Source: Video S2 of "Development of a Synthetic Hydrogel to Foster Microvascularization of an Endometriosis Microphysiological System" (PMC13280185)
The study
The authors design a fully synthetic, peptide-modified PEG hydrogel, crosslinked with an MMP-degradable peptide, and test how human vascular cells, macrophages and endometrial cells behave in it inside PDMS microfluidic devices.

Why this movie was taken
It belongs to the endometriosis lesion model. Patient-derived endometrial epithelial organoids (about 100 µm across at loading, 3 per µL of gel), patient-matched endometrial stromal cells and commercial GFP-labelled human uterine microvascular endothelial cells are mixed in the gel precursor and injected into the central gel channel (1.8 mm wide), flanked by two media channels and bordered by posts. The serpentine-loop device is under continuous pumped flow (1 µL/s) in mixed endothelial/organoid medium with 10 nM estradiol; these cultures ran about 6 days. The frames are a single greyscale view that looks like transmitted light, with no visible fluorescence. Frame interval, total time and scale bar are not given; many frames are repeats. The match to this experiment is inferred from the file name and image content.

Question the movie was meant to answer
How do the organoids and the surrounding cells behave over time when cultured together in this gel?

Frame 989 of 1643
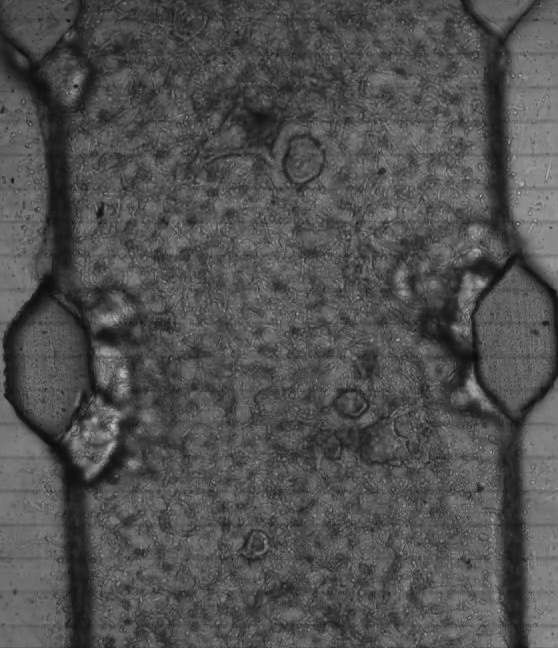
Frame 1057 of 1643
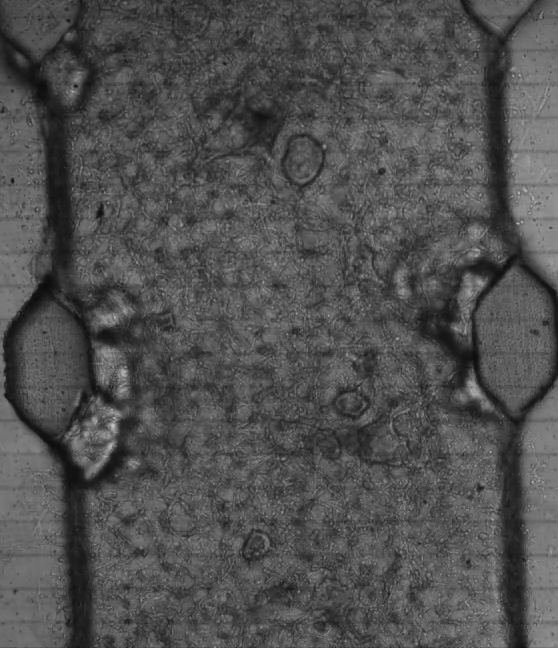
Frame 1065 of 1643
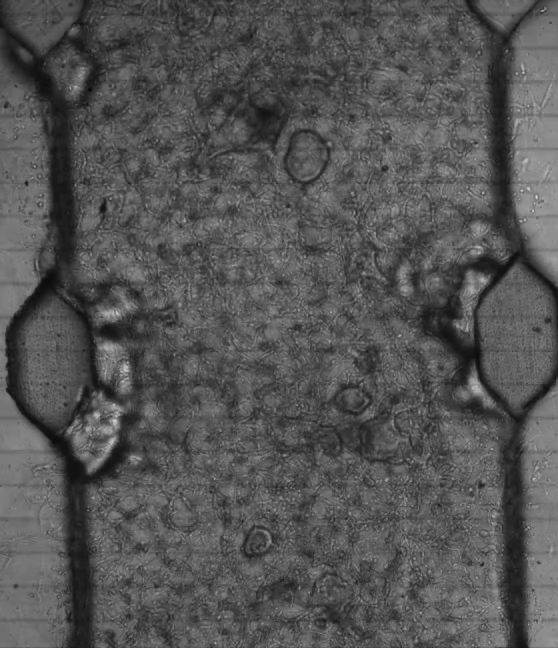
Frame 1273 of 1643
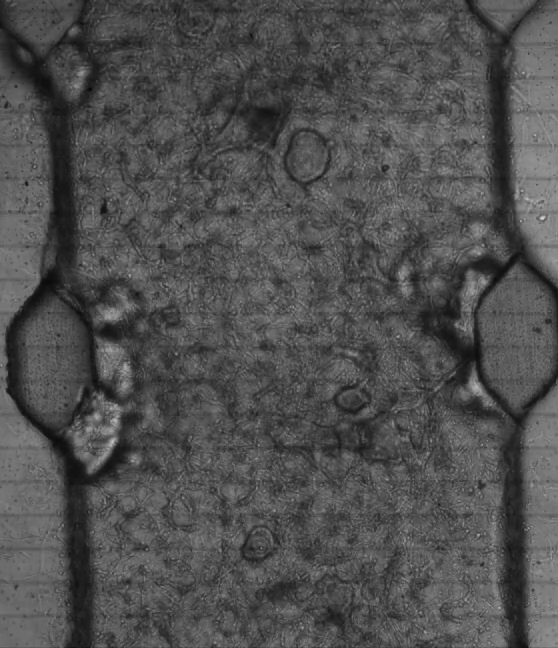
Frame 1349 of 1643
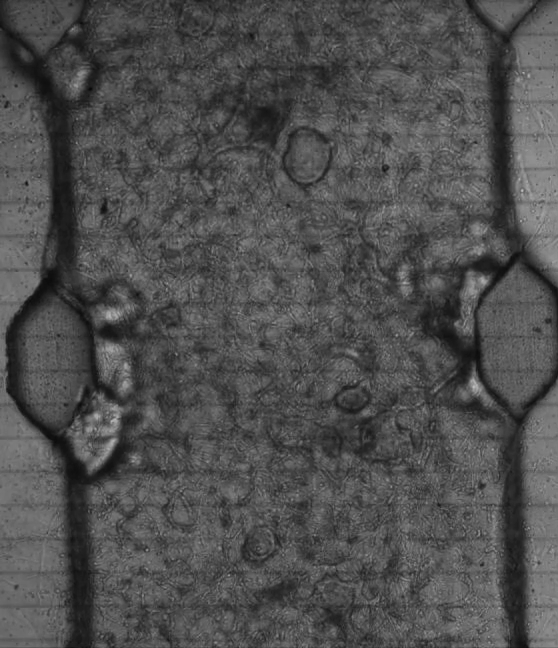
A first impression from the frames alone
New ring-shaped bodies become visible late where no organoid was seen at loading. Seen: ring or loop outlines appear in at least three places with no recognised organoid at frame 1, and recur in later views through changes of focus. Inference: they could be new cysts grown from single epithelial cells or fragments, endothelial loops or lumens in cross-section, or cells curled around gel pockets. The notes follow only the starting organoids and call vessels unresolved, so these rings are the best candidates for new structure. Focus may have revealed bodies already present.

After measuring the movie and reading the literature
Late rings: one cyst-like, one pocket, one arc
Of three rings said to appear late around endometrial organoids in a gel, one is probably an epithelial cyst whose position was partly outside the picture at the start, one is probably a gel pocket outlined by cells, and one is not a closed ring.

The question is whether new cysts or vessel loops form late in this endometriosis-lesion gel. Of three reported places, one holds a convincing ring, one a loop that is probably a cell-bordered gel pocket, and one only an open arc. None of the three is shown to have formed during the movie. Decisive tests are missing: these frames have no endothelial fluorescence, epithelial stain or depth stack.

The movie contains several jumps in position and focus, fitting the paper's daily handling (inference). Frames 565-775 are defocused, and alignment shifts reach 20 px.

The top ring is real. It scores above all 33 control positions at its height in nine of nine samples from frame 1150. It is about 36 px wide, roughly 160 µm, with a thin smooth wall like the known organoids. It already beats every control at frames 640 and 900, before the claimed start at 984, but only in two of ten samples between 640 and 1090. Nothing is detectable in frames 20-540, when the image edge hid up to almost half of its footprint. I first read a kymograph as showing its wall moving outward from frame 300. Tracking against 51 controls did not confirm that, so its growth and early presence remain unproven; its diameter is constant after 1150.

A comparator shows why early absence means little. The small lower ring is visible by eye from frame 46, yet my score misses it at frames 20 and 150; it later reaches 39 px. The authors likewise use Day 1 as baseline because organoids are hard to see on Day 0.

The lower-left loop keeps its size while known organoids grow. Its inside is clear, and its angular outline joins neighbouring lines. Gaps between network cells fill the paper's fluorescence images, so a gel pocket fits best, but without fluorescence this is inference. The upper-right arc scores below most gel positions in 18 of 18 samples.

The top ring could have grown from a single cell. Figure 7C shows such cysts by Day 3 in droplets of this gel, and Figure 7E has an unboxed round body at Days 4-6 that I cannot see earlier. But intact organoids were loaded, and the early view is poor. I give 17% to emergence inside the flowing co-culture, the only part not already in the paper. The other movie has no organoids, so the finding cannot be repeated.

Most probably this is ordinary organoid culture and network meshing, made to look new by framing, focus and crowded cells.

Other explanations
1. A grew from a single epithelial cell or tiny fragment (about 20%). For: no ring at frames 20-300; Fig. 7C shows single-cell-derived cysts visible by Day 3 and enlarging to Day 7 in this gel, a timing and form compatible with A. Against: intact organoids were loaded; part of the footprint was hidden early; small organoids are hard to see on Day 0; ROCK inhibitor was present in the droplets but not in the device medium.

2. Focus or framing alone revealed a body of unchanged size. For: frames 565-775 are defocused (sharpness 0.053-0.057, later 0.07-0.09); A is constant in size from 1150; C is constant throughout. Against for A: its score rises within the run 1090-1340 (1.07 to 1.30) while sharpness stays near 0.072-0.074, although slow focal drift is not excluded. Cannot be ruled out for either.

3. Endothelial lumen in cross-section. Against for A: about 160 µm against 30-35 µm network widths (Figs 6, S12, S15). For C unlikely but untested without GFP.

4. Chance alignment of texture. Unlikely for A late (9 of 9 samples above all 33 local controls, though successive samples are not independent). Possible for C, accepted for B.

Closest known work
Nearest: PMC13280185 (opened; the source). Same gel, device and movie: organoid growth in the device, single-cell emergence in monoculture droplets, poor Day 0 visibility. What would be left as new is only organoid emergence from cells or fragments inside the flowing co-culture, which this movie does not demonstrate.

PMC11299152 (opened, passages): organoid formation and time-lapse images in GelMA; no flowing vascular co-culture in the passages read.
PMC10552259 (opened, passages): organoids forming from menstrual-fluid epithelial fragments in Matrigel, imaged 1-2 days after plating; no endothelium in those passages.
PMC7061944 (opened, passages): organoid fragments under 50 µm on stromal collagen scaffolds form an epithelial layer rather than cysts.
PMC10873332 (not opened, search listing only): endothelial networks around spheroids on a chip.

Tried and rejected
My earlier claim that A's right wall can be followed from frame 300 moving outward is withdrawn: it rested on reading a kymograph, and tracking with 51 controls did not confirm it. Diameter estimates for A before frame 1090 (21-44 px) are unreliable because the ring itself is not distinguishable then.

The first ring search timed out. Checks gave A an apparent early score of 1.2-1.3, an artefact of filling the missing image edge, removed with reflected fill and same-height controls. A narrow oval near B (x372 y150) was not persistent (p 0.04-0.37). The whole-gel ring search also ranks debris and channel edges, so it was not used to count cysts. Video S1 cannot serve as a control.

